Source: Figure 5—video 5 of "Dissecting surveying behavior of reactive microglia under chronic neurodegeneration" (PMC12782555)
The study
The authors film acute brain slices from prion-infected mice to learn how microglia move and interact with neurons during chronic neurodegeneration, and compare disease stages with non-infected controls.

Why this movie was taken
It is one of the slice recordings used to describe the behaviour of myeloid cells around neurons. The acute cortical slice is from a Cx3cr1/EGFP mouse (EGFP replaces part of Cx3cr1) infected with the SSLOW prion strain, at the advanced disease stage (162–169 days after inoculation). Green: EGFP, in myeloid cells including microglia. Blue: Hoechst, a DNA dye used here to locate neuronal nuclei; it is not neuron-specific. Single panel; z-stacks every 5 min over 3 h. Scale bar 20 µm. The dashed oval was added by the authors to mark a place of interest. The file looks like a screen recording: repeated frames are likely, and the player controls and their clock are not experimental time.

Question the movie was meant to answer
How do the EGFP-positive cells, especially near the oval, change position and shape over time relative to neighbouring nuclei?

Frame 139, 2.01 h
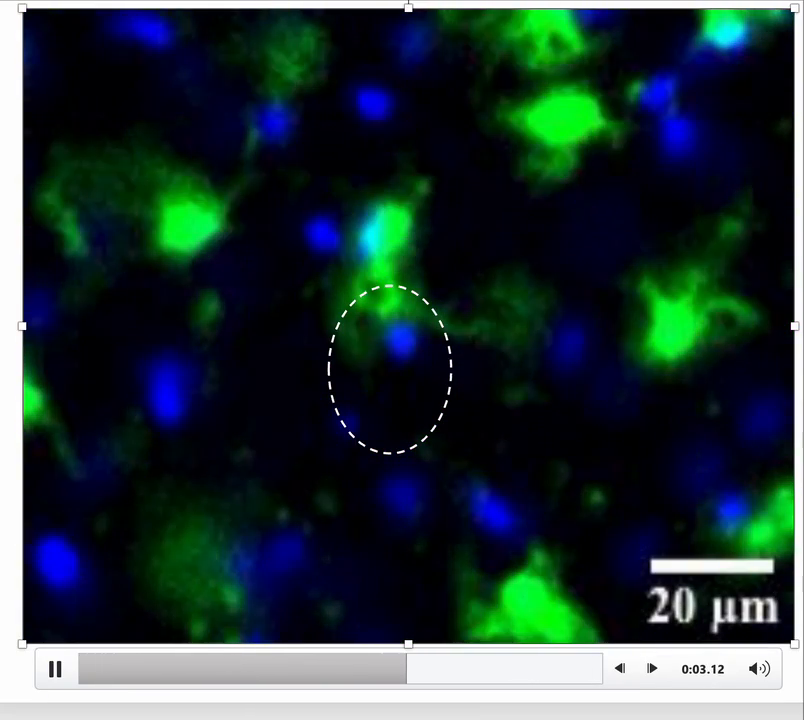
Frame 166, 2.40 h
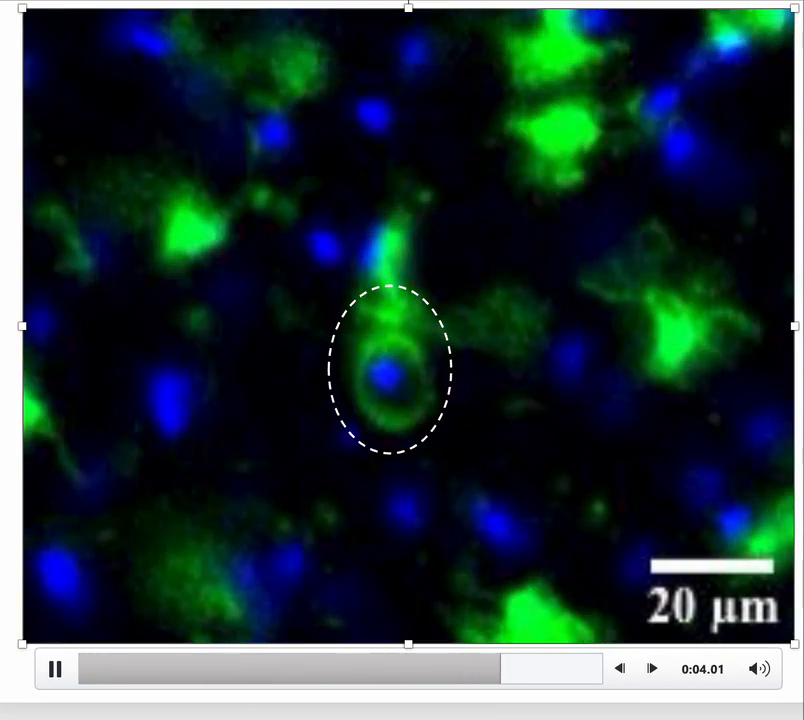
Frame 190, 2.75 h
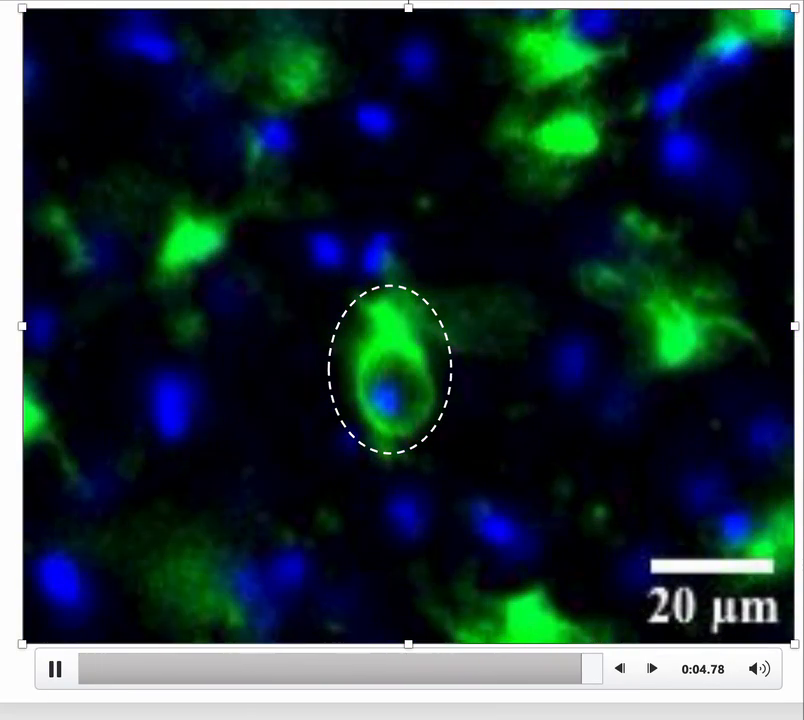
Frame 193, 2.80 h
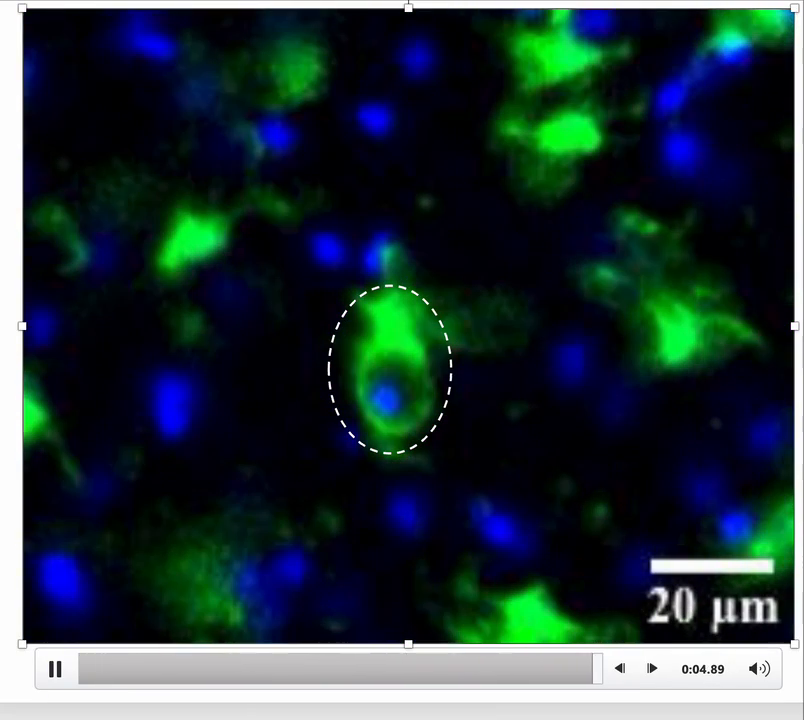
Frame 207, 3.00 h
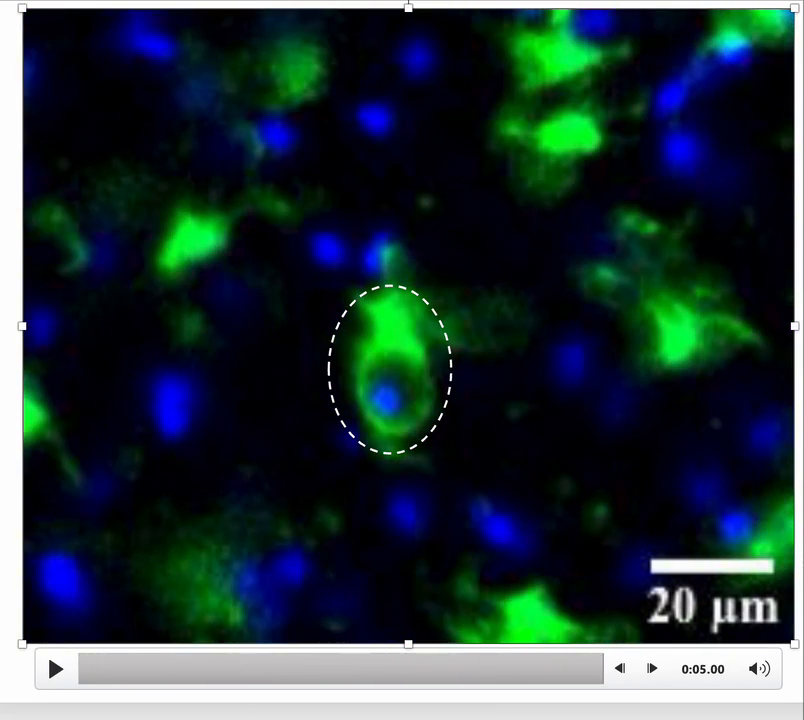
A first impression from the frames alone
The enclosed nucleus crosses an outline that itself stays still. Seen: the ring first closes around mostly empty space, with the nucleus at its upper rim (2.30-2.39 h). The nucleus then moves to the opposite, lower wall by about 2.48-2.56 h and stays there, roughly 5-6 µm in all, while the ring's outer outline and the surrounding nuclei hardly move. Inference: the microglion may be tracing the surface of an existing soma whose nucleus is being displaced inside it, by pressure from the incoming cytoplasm or by the neighbour's own cytoskeleton. Alternatively, a small cell is being swallowed into a larger pocket. A nucleus relocating within a live neighbour under microglial wrapping is not explained by the background and would be a mechanical effect of envelopment. Some slow displacement before firm contact argues against the microglion being the only cause.

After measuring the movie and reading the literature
Nucleus jumps across its microglial wrapping in minutes
In one prion-infected brain slice, as one microglial cell closes a ring around a neighbour, a small DNA-stained nucleus moves about 8 µm across the ring in roughly 25 minutes while the ring stays nearly still, but the film cannot show whether it moves inside a neuron or is a small body being pulled in.

In advanced prion disease, reactive microglia wrap themselves around neighbouring cells. Here an EGFP-positive cell comes in from the right, settles beside one nucleus, sends arms downwards and closes a ring. The question is whether the nucleus inside really crosses that ring.

In this one cell it does. The file contains 45 distinct images, and one compact Hoechst body, about 5 µm wide, can be followed through all of them. After drift correction with seven neighbours it steps 1.2, 2.5, 2.2, 3.4 and 0.9 µm at frames 159-172, while neighbours move 0.1-0.3 µm per step. Relative to the ring it travels about 8.4 µm in about 25 minutes, more than the first reader estimated. The ring, about 11 by 15 µm, shifts by less than 1 µm. The jump overlaps closure: wall coverage goes from 0.58 to 1.00 over the same stacks, though the first step precedes closure.

What moved cannot be decided, because no membrane, cytosol or neuronal label is present and depth is not shown. A ring of soma size over dark space suggests that an existing soma was being coated, with its nucleus displaced inside. In Fig 8 video 2 a ring leaves and re-forms at one place round an off-centre nucleus that stays still, so such rings can follow a standing object. But here the nucleus began outside the later ring and had drifted 5-6 µm before the cup formed, mostly once EGFP material touched it. That fits nearly as well with a small cell or condensed body drawn into a pocket, or a satellite cell sliding over a soma. I give displacement within a soma 35-40%. That the microglial cell pushed it is untested.

The fast crossing did not repeat. Five wrapped or contacted nuclei in three movies moved 0.5-1.6 µm over comparable intervals; a sixth track was unreliable. In Fig 5 video 7 a nucleus shifts slowly by about 4 µm by eye. So wrapping alone is not enough to move a nucleus. A wider search also returned large moves for other nuclei, probably tracking errors but unchecked.

The paper prints this cell in Fig 5c, with the nucleus at the top of the ring and then lower down, but the legend and the passages I read mention only envelopment. The nearest other paper, a fixed-tissue study by the same group, describes neurons cupped by microglial somas without apoptotic markers. What is left as new is a single rapid nuclear shift during ring closure, worth repeating with a soma label in three dimensions.

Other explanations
1. A small or shrunken cell, or condensed nuclear body, carried whole into a larger microglial pocket (about 30%). For: compact, about 5 µm; moves with the advancing EGFP tip before closure; starts outside the ring. Against: static nuclei nearby are 5.1-5.8 µm, so size is not special; the pocket is much larger than the visible cargo.
2. A satellite cell's nucleus sliding over or under a wrapped soma whose own nucleus is dim (about 20-25%). For: 10x objective, about 20 µm slice, depth not shown; Hoechst is not neuron-specific; many EGFP somas show no distinct nucleus; one ring in Fig 5 video 7 holds no visible nucleus. Against: the nucleus stays within the ring afterwards, with unchanged size.
3. Two nuclei swapping in depth, focus or registration artefact (about 10%). Against: continuous track, constant size and signal, still neighbours. Not fully excluded at 5-min sampling.
4. The microglial cell's own nucleus: rejected, since the spot is tracked from the first frame, before the EGFP cell arrives.

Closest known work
PMC12782555 (source, opened): the same event in Fig 5c; full and reversible envelopment reported; nuclear shift printed but not mentioned.
PMC11601909 (nearest other paper, opened at passages): fixed prion brains; microglial somas cup neuronal somas, mostly partly, without apoptotic markers. Same wrapping; no live nuclear movement. What is left as new is only the rapid shift of the nucleus during ring closure, in one cell.
PMC13365027 (opened at passages): same group, live slices of aged mice; mobile microglia, no increase in envelopment; nothing on displaced nuclei.
PMC9674339 and PMC4553390 (title and opening only): zebrafish microglia taking up dying neurons live; cargo moving into a pocket would be an ordinary form of this.
PMC3398896 (title and opening only): EGFP microglia phagocytosing injured neurons in slice culture.

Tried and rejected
Drift: corrected with seven neighbours; cannot explain the jump. Two spots or focus swap: no double spot, no dip in size or signal. Soma shadow before contact: none detectable, uninformative because background is clipped. Small nucleus as proof of pyknosis: rejected, neighbours are nearly as small. Population search for other fast nuclei: in this movie one other weak nucleus, near (272,548), gave 6.9 µm, and high tails appear in every movie including the uninfected one (up to 12.9 µm). I suspect tracking jumps but did not check them by eye, so I cannot say that fast moves are unique to the wrapped nucleus; medians were 0.6-2.4 µm per 4 intervals. Six literature searches gave no report of a nucleus displaced during microglial wrapping; only open papers' titles and abstracts were searched.

